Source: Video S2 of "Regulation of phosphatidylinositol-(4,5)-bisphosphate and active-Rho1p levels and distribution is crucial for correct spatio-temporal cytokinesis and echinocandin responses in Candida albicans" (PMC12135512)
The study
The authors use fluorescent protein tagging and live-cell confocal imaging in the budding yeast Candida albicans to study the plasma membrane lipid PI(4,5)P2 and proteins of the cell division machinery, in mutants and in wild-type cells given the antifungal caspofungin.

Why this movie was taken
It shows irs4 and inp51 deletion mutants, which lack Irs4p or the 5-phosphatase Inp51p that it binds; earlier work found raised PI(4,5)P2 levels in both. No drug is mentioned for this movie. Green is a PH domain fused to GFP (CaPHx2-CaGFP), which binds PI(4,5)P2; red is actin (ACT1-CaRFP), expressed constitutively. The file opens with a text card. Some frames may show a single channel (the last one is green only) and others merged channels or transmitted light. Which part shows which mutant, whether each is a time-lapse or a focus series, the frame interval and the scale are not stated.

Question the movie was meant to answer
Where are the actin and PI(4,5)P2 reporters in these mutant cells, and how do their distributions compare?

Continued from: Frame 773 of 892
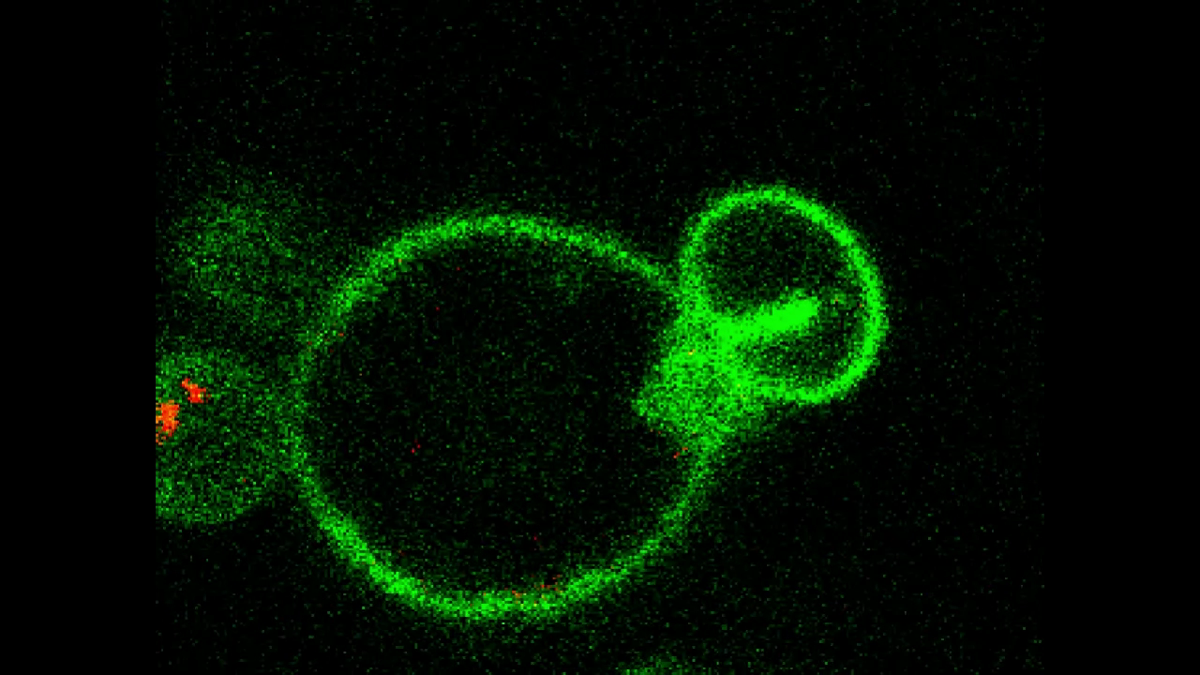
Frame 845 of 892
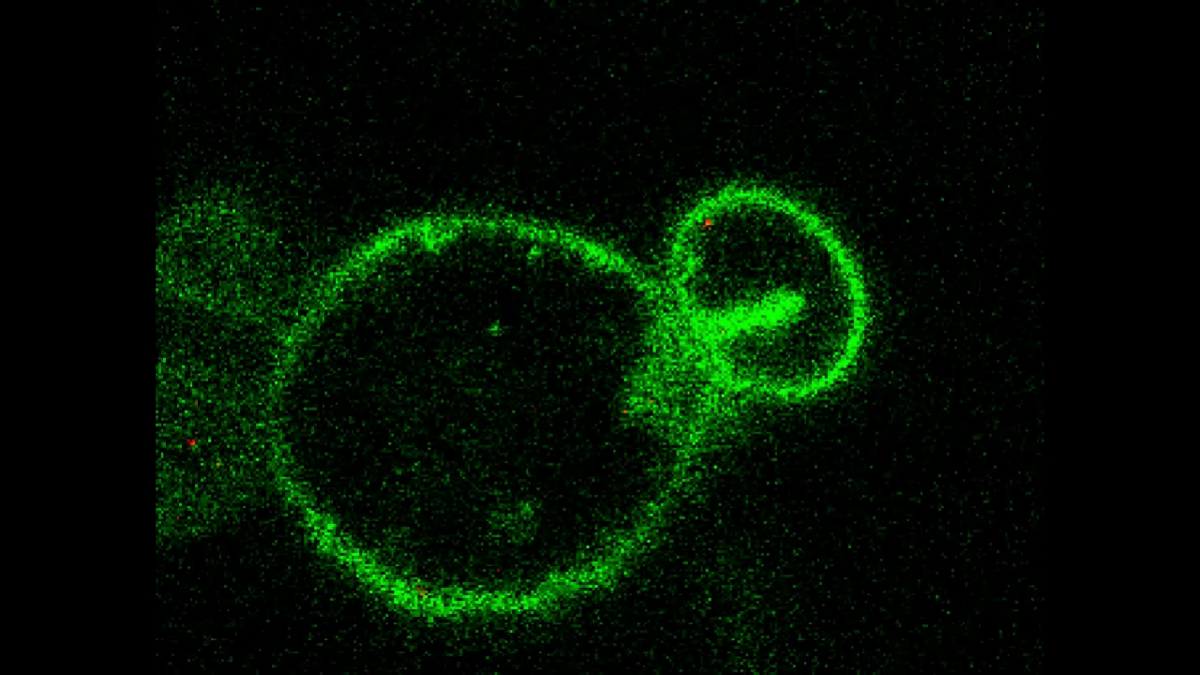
The neck folds remain in place with essentially no actin, so the mutant still fails to clear this membrane. The PI(4,5)P2-rich finger stays rooted, at nearly constant length, and the mother-side wedge persists although its signal thins late. Early on, one bright Act1-RFP spot sits in the bud between the finger's tip and the far cortex and another at the mother's cortex away from the neck. The bud's spot then lies at its far cortex and the mother's shrinks before both vanish, so these were probably ordinary cortical patches, not a new cap on the finger.

Elsewhere the mother's interior stays dynamic. Actin-free PI(4,5)P2 dots appear at a new place in almost every imaging step: beneath the cortex, then deeper, then on the side toward the neighbour, then as a pair near the cortex, and finally deep again with a hazy body opposite. Small inward thickenings form late along the cortex. The dots could be internalised compartments or fold tips crossing the section, but no pinching off is resolved.

The neighbour's bud also loses its bright actin bodies, and it is blurred and sliding out of view, so it no longer serves as a control. Bleaching, drift or a section change may now contribute to the lack of actin, though the folds were bare before that loss.

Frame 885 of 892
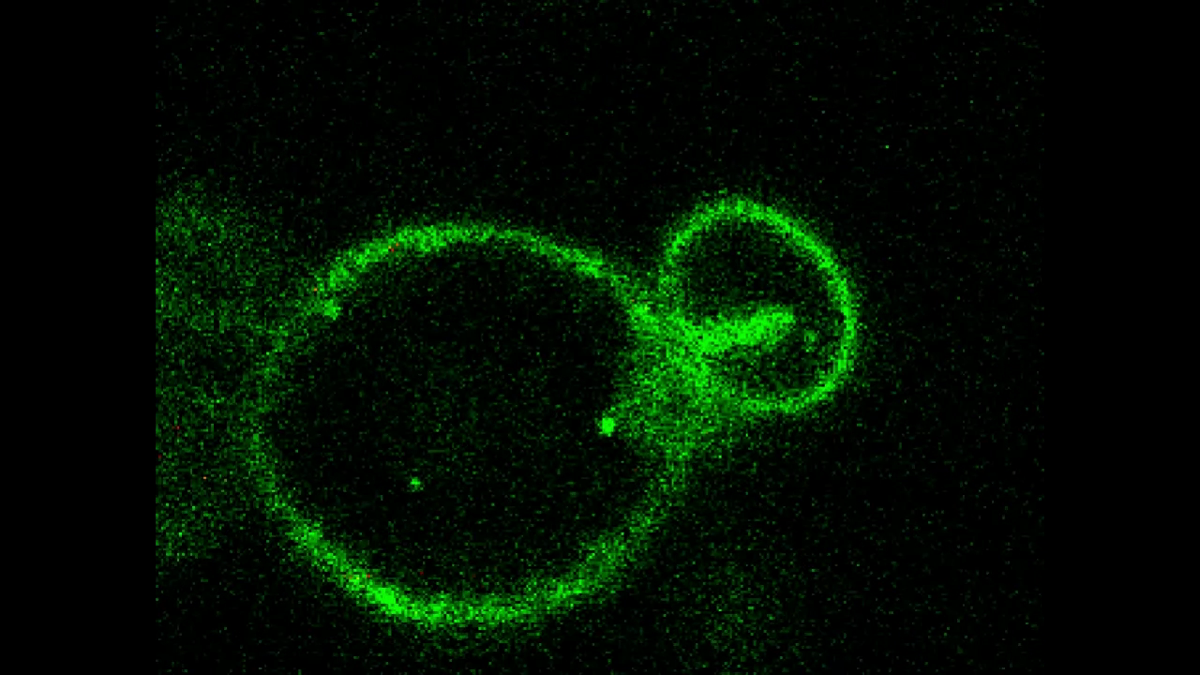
The mother now carries more, brighter PI(4,5)P2 bodies away from its rim, while the neck folds remain. One compact body appears beneath the cortex; at the next imaging step there are two there, plus a larger one deep on the opposite side. By the end these have gone from their places, leaving a small deep dot and a cortical thickening. Such rapid turnover without visible actin favours mobile compartments, though cross-cut fold tips remain possible. In yeasts generally, 5-phosphatases strip PI(4,5)P2 from endocytic membrane around internalisation, so labelled compartments would fit impaired removal.

A faint dot just off the mother-side wedge persists and ends bright at its edge. It may be a piece shed from the wedge or a compartment docking there, but no separation is resolved.

The bud's finger stays rooted at similar length, dimming slightly, with a faint dot beyond its tip. Act1-RFP is reduced to isolated specks, so the folds still persist without visible actin, with bleaching or focus drift not excluded.

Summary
*C. albicans* normally coordinates plasma membrane PI(4,5)P2 with actin during endocytosis, budding and septum formation; Inp51p removes the lipid, and Irs4p binds Inp51p. Times are frame numbers because the interval is not stated.

In part 2a (about 255–483), the PH probe lined every sectioned cell but also marked inward patches. In the central cell, one attached patch stayed largely actin-free, while a later one lengthened into a hook, then shortened to a knob as Act1-RFP came and went. The patches turned together with the cell, by roughly 40°, so they are lasting features of its own membrane.

In part 2b (569–885), a mother and bud gathered both signals at their neck by 623–629. Instead of a visible flat septum, PI(4,5)P2-rich membrane thickened, sent a finger into the bud by 665 and formed a bulge, then a wedge, in the mother by 689–701. Actin capped these folds intermittently and was nearly gone by 749. The folds remained at 885, while actin-free PI(4,5)P2 dots appeared and vanished inside the mother. The neighbour still grew a bud, so polarised growth was not abolished.

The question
The movie answers this partly. PI(4,5)P2 lies along the plasma membrane and in abnormal-looking inward patches, neck folds and internal dots. Actin forms changing spots at cortices, in buds and on parts of some folds. Overlap is local and temporary: actin covers the knob at 471, a neck spot at 623 and the finger's tip at 701, but not the opposite patch at 471 or most of the finger. The knob and the bare opposite patch at 471 show mismatch best, because both lie in one cell at one moment, where bleaching cannot explain the difference. Bare neck folds at 749–773 agree, but actin was also falling at the mother's cortex by then, although the neighbour's bud stayed bright; by 885 bleaching or drift may contribute. The movie shows selected cells, has no wild-type control and does not identify irs4 or inp51, so it cannot establish frequency, cause or differences between mutants.

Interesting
1. Actin often sits at the finger's tip or just beyond the wedge's apex (665–725), then leaves. It may drive extension without completing scission or septation. I am moderately sure of the pattern but unsure of the cause. Test with z-stacks, endocytic coat and scission markers, and latrunculin before and after folds form.

2. Folds enter both bud and mother from one neck (665–701). Cytokinesis may be directing septal membrane, perhaps with wall, inward; the study's Video S1, from the same mutants, also shows probe patches arising beside division sites. I am fairly sure of the shape in this section, but not of its contents, and a small shift in section at 629 may have helped bring the plug into view. Test with chitin staining, electron microscopy, and Myo1 and septin markers, comparing complemented strains.

3. Actin-free PI(4,5)P2 dots appear at changing positions within the mother (797–885), and one ends at the wedge's edge. They may be endocytic compartments that kept the lipid, or fold tips crossing the section. I have low confidence in either identity. Test with an FM4-64 pulse-chase, endosome markers and fast three-dimensional imaging, using a PH mutant that cannot bind PI(4,5)P2 as a probe control.

